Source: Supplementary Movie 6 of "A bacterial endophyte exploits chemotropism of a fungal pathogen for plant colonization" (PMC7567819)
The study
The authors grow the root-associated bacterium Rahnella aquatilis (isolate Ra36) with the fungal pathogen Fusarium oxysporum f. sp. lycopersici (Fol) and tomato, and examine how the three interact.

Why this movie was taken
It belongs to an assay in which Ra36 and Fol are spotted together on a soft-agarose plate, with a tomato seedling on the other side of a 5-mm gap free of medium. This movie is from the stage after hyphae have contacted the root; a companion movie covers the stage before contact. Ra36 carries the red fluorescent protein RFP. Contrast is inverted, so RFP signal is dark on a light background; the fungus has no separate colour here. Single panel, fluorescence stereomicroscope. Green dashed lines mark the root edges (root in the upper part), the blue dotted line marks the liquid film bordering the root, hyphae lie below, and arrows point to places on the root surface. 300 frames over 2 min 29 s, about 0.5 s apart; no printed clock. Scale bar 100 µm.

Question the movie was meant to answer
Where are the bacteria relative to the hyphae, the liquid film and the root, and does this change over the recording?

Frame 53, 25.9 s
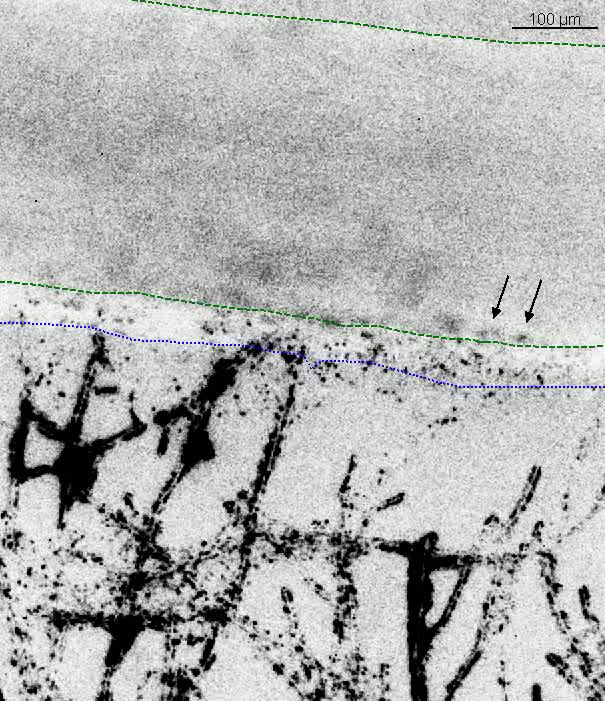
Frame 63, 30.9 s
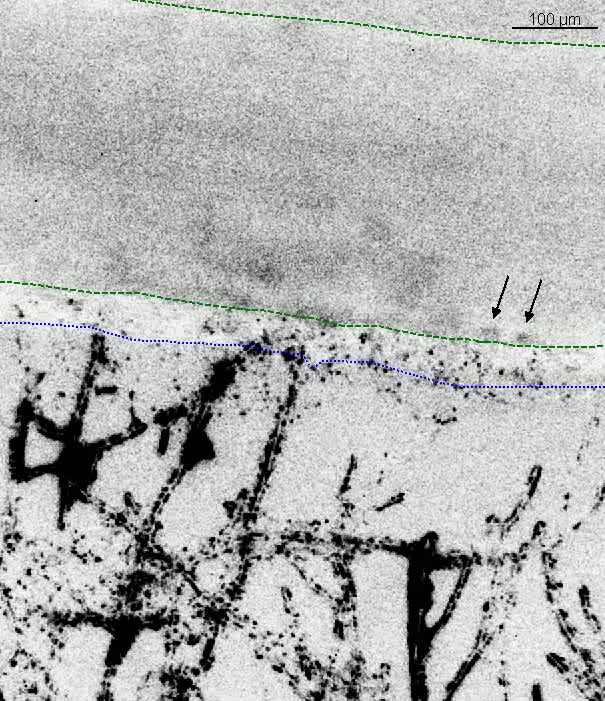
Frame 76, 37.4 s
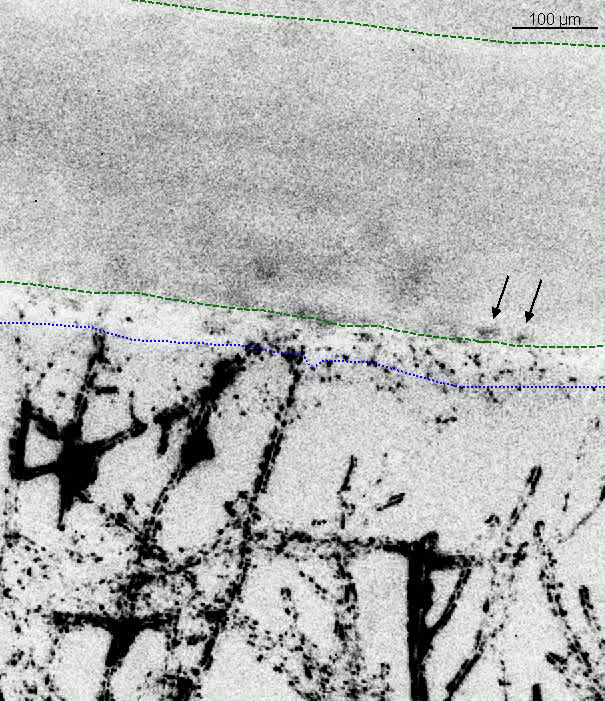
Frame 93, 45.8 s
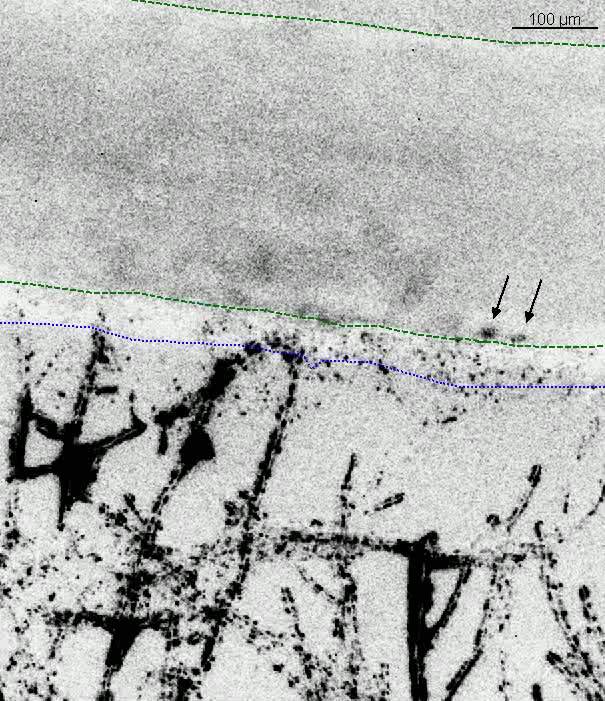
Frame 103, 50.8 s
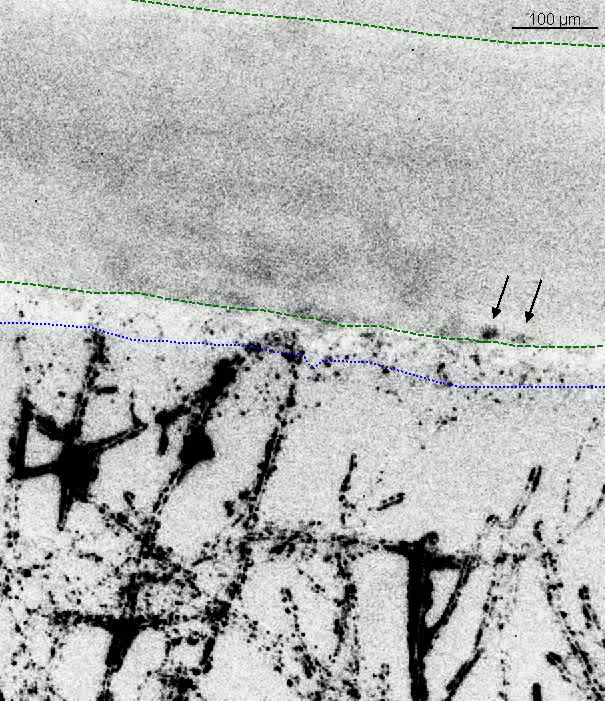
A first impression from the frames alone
Two neighbouring root sites fill at different times and stay confined. Shown: the second site gains signal first (about 22-25 s), weakens near 31 s and stays modest. The first flickers, then rises from about 33 s, steeply to 50 s and slowly afterwards, and keeps the same small footprint for nearly two minutes. Neither spreads along the root. Inference: a rise that slows looks like a small pocket filling, or cells sticking at a site of limited capacity. Mere passage should not persist this long in one place. Division is too slow to explain a gain over seconds.

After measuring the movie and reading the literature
Two root spots gain bacteria at different times
As swimming bacteria leave fungal threads for a tomato root, two neighbouring spots on the root edge brighten roughly 8 to 15 seconds apart, and the brighter one keeps the same width of about 20 micrometres for the rest of the recording.

The decisive tests cannot be run on this movie: it has no depth information, no view of the root surface, no single-cell tracks and no mutants. Everything below concerns two arrowed sites on one root.

Rahnella reaches the root along fungal hyphae, and the authors state that it then accumulates on the root surface, marking these places with arrows [15]. The first reader adds how each place behaves, and that behaviour is in the pixels. The right-hand site brightens first, abruptly at 24 s, dips slightly at 30-34 s, then climbs slowly [9]. The left-hand site flickers, then rises from about 32 s, fast until about 45 s and more slowly later [9, 12, 13]. Right leads left in both ways I measured it, by 15 s [22] or 8 s [33]. The left site stays about 20 µm wide and a dark gap separates the two [22]. Bare root edge stays flat [3], and none of 5,638 same-size control windows gained as much as the left site [22].

New cells arriving is the best reading. Summed signal grows 3.1- and 2.6-fold, more than refocusing should give, and a fixed out-of-focus ring on the root hardly changes [5]. Neither site copies activity elsewhere, so a refracted image is unlikely [14]. Nearby film and the hyphae fade meanwhile [3, 9], though no cell was followed in and bleaching may contribute.

Several results cut against a richer story. I first read the rises as one or a few cells at a time; a smooth rise with realistic noise gives as many steps (20 and 16 expected, 18 and 10 found), leaving only the right site's first jump as unusual [33]. I also thought sites farther from the hyphae filled first; over 15 root peaks there is no such trend [33]. Both sites were faintly occupied at the start [3]. Other places also gain, 6 of 15 persistently, counting both arrowed sites [33].

'Limited capacity' is weak. The left site slows even in pixels that never clip [33], but later loses about a fifth of its signal and regains it [9], and the right site never levels off. Its late pattern is mostly static with a reshuffling part [9], so sticking and milling in a crevice cannot be separated.

The nearest work I opened already films a swimming bacterium settling on a root at half-second intervals [35], and motile islands and activity at root cell junctions are described over hours [26]. The source paper's own 48-h image shows scattered clusters on the root [34]. It plots no kinetics for these sites in the material I read [16, 30, 31]. What is left is a short, measured example of a familiar process: neighbouring spots gain bacteria at different times, cause unknown.

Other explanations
1. Cells already there come into focus (about 12%). For: faint signal at both sites at t=0 [3]; hyphal sharpness falls 4% [4]; no z-stack. Against: summed flux grows 2.6-3.1 times [5]; a fixed ring on the root about 90 px from site 1 changes 1.09-fold [5]; site-1 width is constant [22]. Cells swimming up into focus along the curved root edge would still be arrivals and are not excluded.
2. A thickening film or meniscus concentrates swimmers without retention (about 10%). For: part of the texture moves [9], and the sites fluctuate. Against: neighbours uncorrelated [9, 33] and divided by a dark gap [22].
3. Refracted or reflected image of film or hyphal bacteria (about 7%). For: sites lie just inside a curved transparent edge. Against: no distant block correlates above |r| 0.34 with either site; film directly below at most 0.06 (site 1) and 0.15 (site 2) [14].
4. Division: excluded by time scale. Drift, repeated frames and display change: not supported [1, 3, 4, 9].

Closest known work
Nearest: PMC5137498 (passages opened [27, 35]). Its Fig. 1A legend and Movie S1 show a B. subtilis cell swimming to an Arabidopsis root and settling, frames 0.5 s apart; motile cells settle hours before biofilm. Same: arrival by swimming on a time scale of seconds. Differs: a single cell, no hyphae, no comparison of neighbouring sites in the passages read.
PMC11574552 (passages opened [26]): islands of mobile B. subtilis on lettuce roots at 12-24 h; activity at root cell junctions and hair sites. Same: confined micro-sites with motile cells. Differs: hours.
PMC7174594 (passages opened [29]): P. fluorescens patches between root cells at 3 days, attributed to growth.
PMC7545031 (passages opened [28]): attachment rate and carrying capacity, whole lettuce root.
PMC7042694 (abstract opening only [32]): reversible attachment of P. aeruginosa, not on a root.
Left as new: seconds-scale brightness histories of two neighbouring patches on one root, for hypha-delivered bacteria.

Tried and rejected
Stepwise, few-cells-at-a-time filling: rejected; smooth rise plus correlated noise gives as many steps [33]. Far sites fill first: rejected on all 15 peaks [33]. Focus and drift as full cause [4, 5]; mirrored source by correlation map [14]; lagged supply from film below: no correlation [14]. Single step and straight line for site 1 [3]. Clipping as sole cause of slowing: never-clipped pixels slow too [33]. Early footprint measure in [3] was contaminated by the arrow and dropped; width re-measured [22].

